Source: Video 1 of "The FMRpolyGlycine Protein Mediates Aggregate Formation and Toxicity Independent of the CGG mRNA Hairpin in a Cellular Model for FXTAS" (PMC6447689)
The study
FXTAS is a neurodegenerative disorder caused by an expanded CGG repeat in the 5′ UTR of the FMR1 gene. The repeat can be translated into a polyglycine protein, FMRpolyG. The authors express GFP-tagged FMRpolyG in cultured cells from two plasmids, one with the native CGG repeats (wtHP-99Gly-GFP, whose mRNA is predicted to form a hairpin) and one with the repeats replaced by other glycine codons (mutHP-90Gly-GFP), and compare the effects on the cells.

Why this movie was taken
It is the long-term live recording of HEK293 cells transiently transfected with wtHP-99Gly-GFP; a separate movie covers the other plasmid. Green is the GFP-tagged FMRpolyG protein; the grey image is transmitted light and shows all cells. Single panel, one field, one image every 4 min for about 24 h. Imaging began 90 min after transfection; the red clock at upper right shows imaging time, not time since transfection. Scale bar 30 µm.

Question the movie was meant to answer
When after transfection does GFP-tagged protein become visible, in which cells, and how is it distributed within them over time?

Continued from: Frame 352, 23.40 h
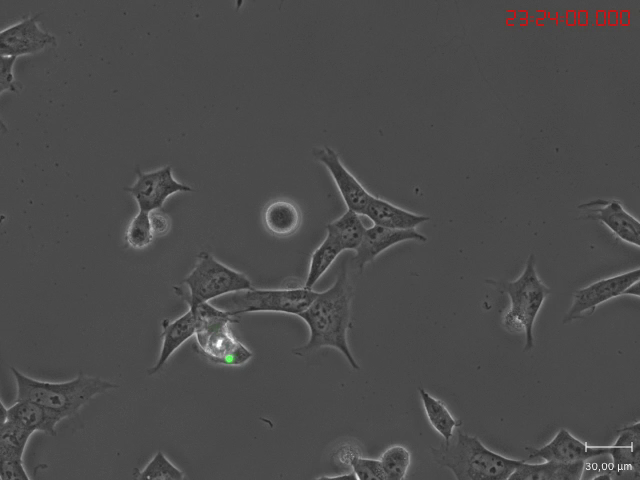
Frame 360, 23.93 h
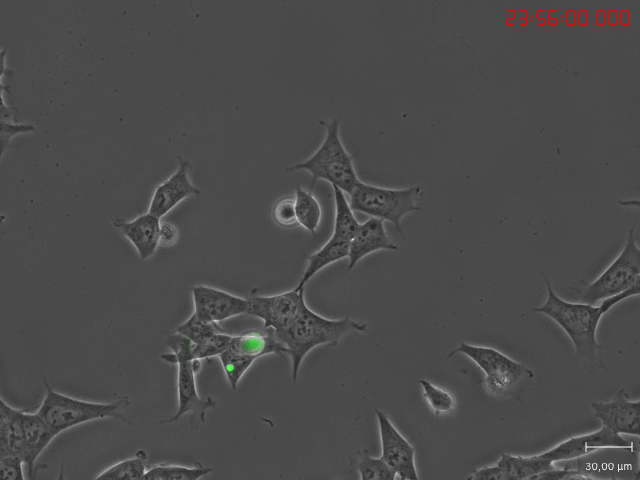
The FMRpolyG-bearing cell, probably the same daughter, re-spreads as the crowded cluster loosens, and its aggregate again lies in the cytoplasm. From 23.60 h it is a flat, triangular cell with visible nucleoli, and the single compact inclusion sits toward its tapered end, apart from the apparent nucleus. The inclusion therefore still sits in an adherent cell about 18 h after the first focus appeared.

The diffuse signal beside it brightens sharply between 23.60 and 23.67 h, as its granular body becomes a smooth sphere and then an oval. Four minutes is too fast for synthesis alone to explain this, so refocusing or a change in cell shape is more likely. The signal returns to at least its level before it faded, so the diffuse pool had not been lost. It stays confined to the oval without forming a compact focus, but overlap still hides whether this is a rounded live cell or a body carried by a neighbour.

The GFP-negative upper-central sphere elongates by 23.73 h and is cleaved by 23.80 h, and one daughter is already flattening, confirming mitosis. About 25.5 h after transfection, no new cell is positive: visible expression remains rare, either compact or diffuse.

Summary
After plasmid uptake, HEK293 cells must transcribe the CGG repeat and translate it in the glycine frame before FMRpolyG-GFP can accumulate. No cell shows signal until 5.47 h of imaging, when one cell forms a faint focus in the cytoplasm beside its nucleus. The focus grows fast until about 12 h and then only slowly, probably because an existing aggregate captures new protein until synthesis slows or turnover nearly balances it. Its host crawls and contacts neighbours, rounds at about 18.3 h, and very probably divides by 19.73 h. The aggregate stays whole, and one respread daughter receives it; a spread cell, probably that daughter, carries it at the end.

A second, slender cell gains dim diffuse signal from about 12.7 h, then collapses into a blebbing sphere by 13.27 h. It stays rounded for hours while its signal rises several-fold. From about 21 h the signal occupies changing shapes in a crowded cluster, so its fate is unresolved, but continued accumulation favours a living cell.

Cells without visible GFP migrate, divide and sometimes round or bleb too, so those behaviours alone do not indicate FMRpolyG toxicity.

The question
The movie answers this partly. FMRpolyG becomes visible about 7 h after transfection in one cell that soon spreads and crawls (5.47–6 h), and about 14–15 h after transfection in a second, slender cell just before it shrinks (12.7–13.2 h). No other cell becomes visibly positive by about 25.5 h. In the first, the protein is one compact inclusion from first detection, lying in juxtanuclear cytoplasm from 5.9 h to 18 h and again in the cytoplasm at 23.93 h; after the division only one daughter has it (20.73 h). In the second, it remains mainly diffuse (19.40 and 23.93 h), though autofluorescence is not excluded. Two positive cells cannot establish typical timing, distribution or toxicity. In the companion movie of the other plasmid, filmed in a denser culture, the first visible protein is also one compact focus, about 14 h after transfection, so compact clustering does not require the native CGG repeat.

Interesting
The aggregate apparently passes to one daughter (19.73–20.73 h). In other work, HEK293 and other cells carrying an aggresome beside the centrosome can divide normally and hand it to one daughter [PMC1750924]; the juxtanuclear site and one-sided inheritance here resemble that. It could spare the sister or simply reflect an indivisible body. One-sided inheritance of the visible aggregate is fairly secure, but crowding weakens lineage certainty and one event cannot show bias. Centrosome and nuclear markers and tracking of many divisions would test it.

The inclusion appears without a visible diffuse phase, whereas the second cell keeps diffuse signal without a compact focus, even as that signal rises several-fold. Aggregation may depend on a nucleation event or cell state rather than on amount alone. Confidence is low with one cell of each type. Sensitive confocal imaging, photobleaching and an expression-level reporter would test this.

The diffuse signal precedes the second cell's collapse, keeps rising while the body blebs and rounds, then seems to stretch, flatten and round again (21–22.2 h). Live but poorly attached fits this best, but a neighbour may have engulfed its remains, and autofluorescence can also rise. Membrane and caspase reporters with three-dimensional imaging, plus untransfected controls for autofluorescence, would separate them.

